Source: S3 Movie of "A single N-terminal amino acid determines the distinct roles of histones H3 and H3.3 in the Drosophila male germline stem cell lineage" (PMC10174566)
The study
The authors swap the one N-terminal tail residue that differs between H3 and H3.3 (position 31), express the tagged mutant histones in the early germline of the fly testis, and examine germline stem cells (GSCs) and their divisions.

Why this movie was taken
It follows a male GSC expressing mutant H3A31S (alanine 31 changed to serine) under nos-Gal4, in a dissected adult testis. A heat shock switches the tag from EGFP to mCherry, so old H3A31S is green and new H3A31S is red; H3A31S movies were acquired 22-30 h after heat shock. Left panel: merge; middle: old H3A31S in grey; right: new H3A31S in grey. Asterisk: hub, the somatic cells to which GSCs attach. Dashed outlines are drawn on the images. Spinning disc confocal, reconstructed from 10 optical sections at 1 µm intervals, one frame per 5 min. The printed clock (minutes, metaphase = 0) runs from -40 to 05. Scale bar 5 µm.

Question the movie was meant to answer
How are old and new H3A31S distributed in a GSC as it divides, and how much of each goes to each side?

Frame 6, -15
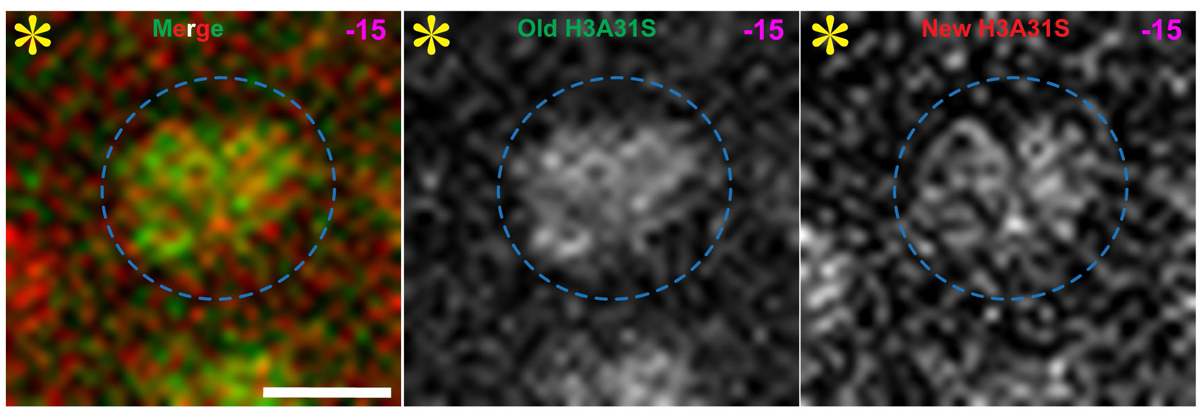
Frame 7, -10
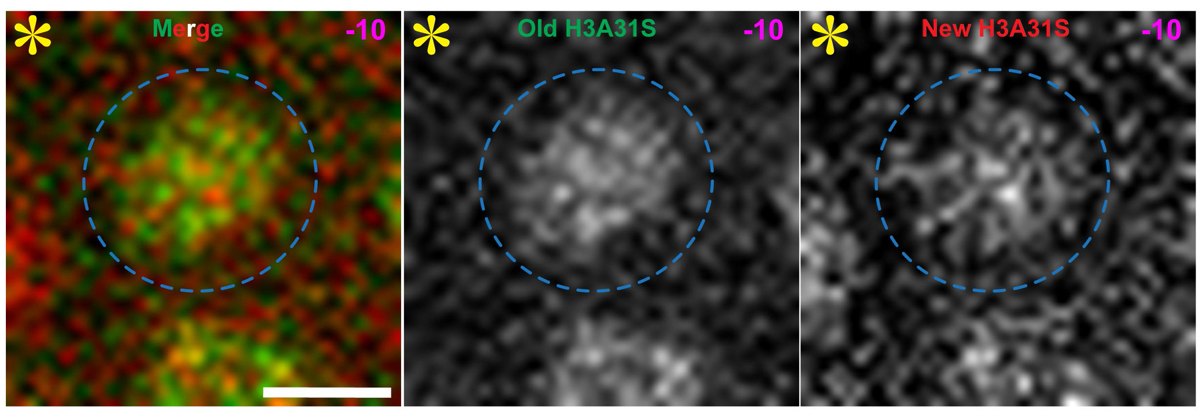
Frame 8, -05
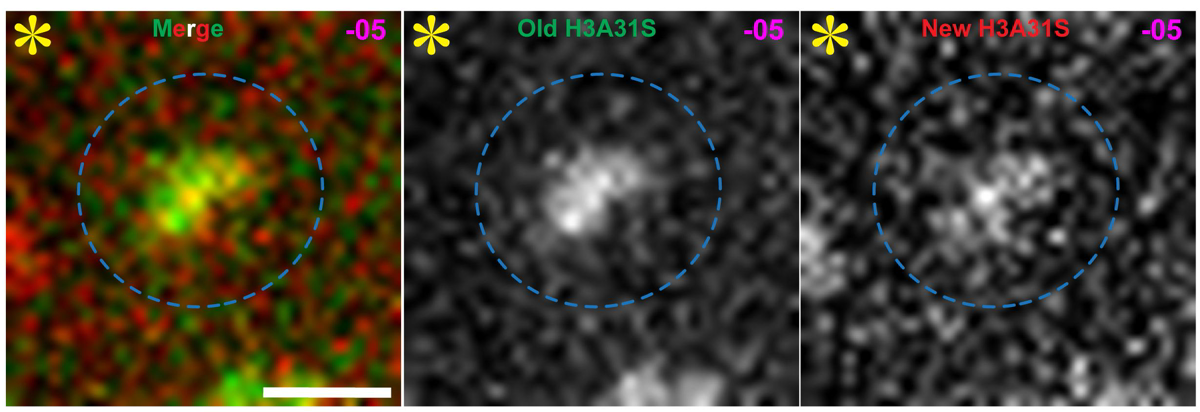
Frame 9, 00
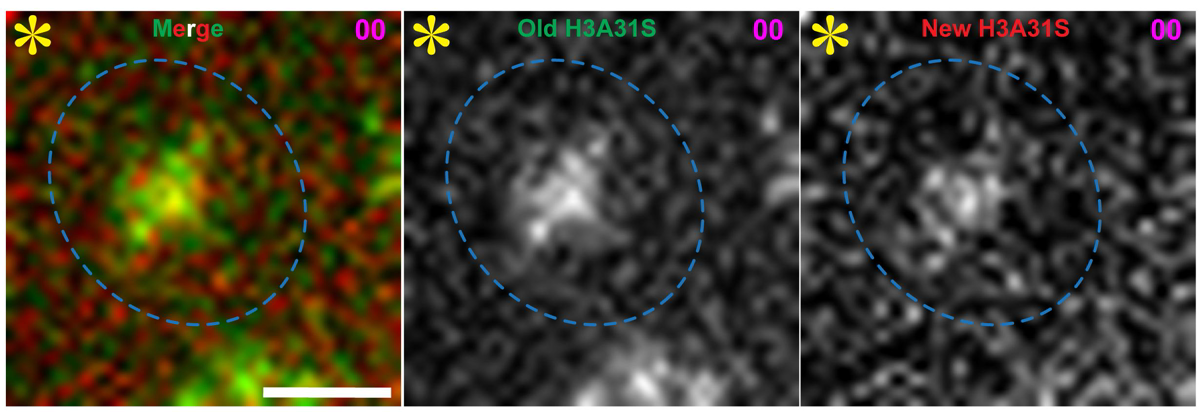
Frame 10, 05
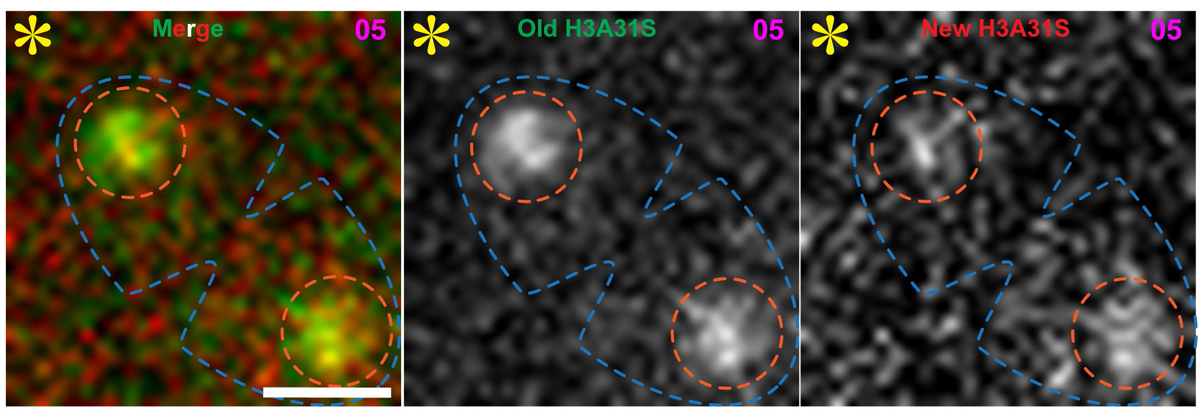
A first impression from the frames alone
Old H3A31S is shared nearly evenly between prospective GSC and gonialblast. The frame shows two compact sets with similar old-histone signal; the earlier background-subtracted estimate was 0.9-1.1, hub-side over far. Earlier work reports a strong old-to-GSC bias for wild-type H3. The inference is that changing residue 31 alone may be enough to lose old-histone retention, making H3 behave like H3.3 in this respect. This is one division at one time point.

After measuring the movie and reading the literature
Mutant old histone splits evenly; already reported
In this one fly stem-cell division, old histone H3 with a single changed residue is divided about equally between the two daughters, and the source paper already reports a reduced average bias across 15 such divisions, although 7 of the 15 still favoured the stem-cell side.

The laboratory that made this movie holds that a male germline stem cell of the fly keeps more old histone H3 than its differentiating sister, and that H3.3 is shared more evenly. The first reader saw that old H3A31S looks evenly shared in the last frame, and inferred that residue 31 alone may be enough to lose old-histone retention.

What the movie cannot do comes first. It is one division at one time point, in a projected display; raw stacks, repeats and same-session controls are not available.

The observation holds for that division. Old histone, hub side over far side, is 0.92-1.00 with a shared background and 1.08-1.14 with local backgrounds. Saturation and gamma do not explain it. The wild-type H3 movie gives 1.31-1.47 by the same shared-background measure, but only 1.12-1.20 with local backgrounds, where a bright neighbour interferes. So the contrast between mutant and wild type in the movies depends on the background used. The H3.3 movie is uninterpretable and the H3.3S31A movie is not clearly even. New H3A31S in this division is lower on the hub side (0.39-0.79), although the legend calls it symmetric; it is too dim to build on.

The inference rests on the paper, which states it under a results heading, citing this movie. Fig 3F gives 1.16 for old H3A31S in 15 stem cells against 1.91 for H3 in 29. In the per-cell table, 15 of 15 mutant cells fall below the H3 median, and mutant and H3.3 cells are not distinguishable. Removing repeated table rows does not alter this.

The claim should be narrowed to a reduced average bias. Seven of 15 mutant cells still pass the authors' asymmetry cutoff and 12 of 15 lean to the hub side, although the spermatogonial control values are also offset. H3A31S resembles H3.3 in segregation at telophase only: in prophase its old-new overlap is intermediate between H3 and H3.3.

Mechanism is untested here. The authors infer impaired recycling of old histone from more symmetric marks on replicating fibres. Whether wild-type H3 is asymmetric at all with endogenously regulated histone is disputed.

The nearest paper is the source itself. The finding is a real observation and a headline result of that paper; nothing in it is new.

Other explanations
1. One unrepresentative cell, about 10%: cannot be excluded from the movie. Per-cell H3A31S ratios run 0.77-1.41, but even the highest is below the H3 mean of 1.91.
2. Display or background artefact, about 5%: gamma and saturation excluded; background choice shifts the ratio by up to 0.2 and nearly removes the contrast with S1. Depth attenuation is untestable in a projection.
3. The two sets are not sisters, about 3%: one plate at 00, two similar sets at 05. The 5-min gap leaves the link inferred.
4. The wild-type reference bias depends on the tag-switch system: unresolved. Li et al. dispute it with endogenously regulated H3.1; Chen rebuts; they reply. This would change the meaning, not the observation.
5. Altered cell state (early germline tumour) rather than a direct effect of the residue: not excluded by the movie.

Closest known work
PMC10174566 (source, opened): same claim, same movie, n=15. Nothing in the finding is left as new.
PMC9134767 (opened in passages): about 1.5-fold more total H3 to the GSC side, not in spermatogonia; H3S10A also increases old-new overlap. Same system, different residue.
PMC12993947 and PMC12993950 (opened): exchange over whether H3 is asymmetrically inherited in fly stem cells; no H3A31S data.
PMC12595462 (Li et al. 2025) and PMC3532436 (Tran et al. 2012): tried, not in the open collection.
PMC11092439, PMC7062693: search hits only.

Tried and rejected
A check local ratios (annulus included picture margin; replaced). Gamma or saturation as cause of evenness. A far-side excess of new H3A31S as a finding: 1 dim division, background-dependent, and the n=15 mean is 1.09, not different from 1 (p=0.23). S4 Movie as an H3.3 comparison: the ratio moves from 0.77 to 1.90 with the background. Repeated S3 Table rows as the source of the H3 difference.

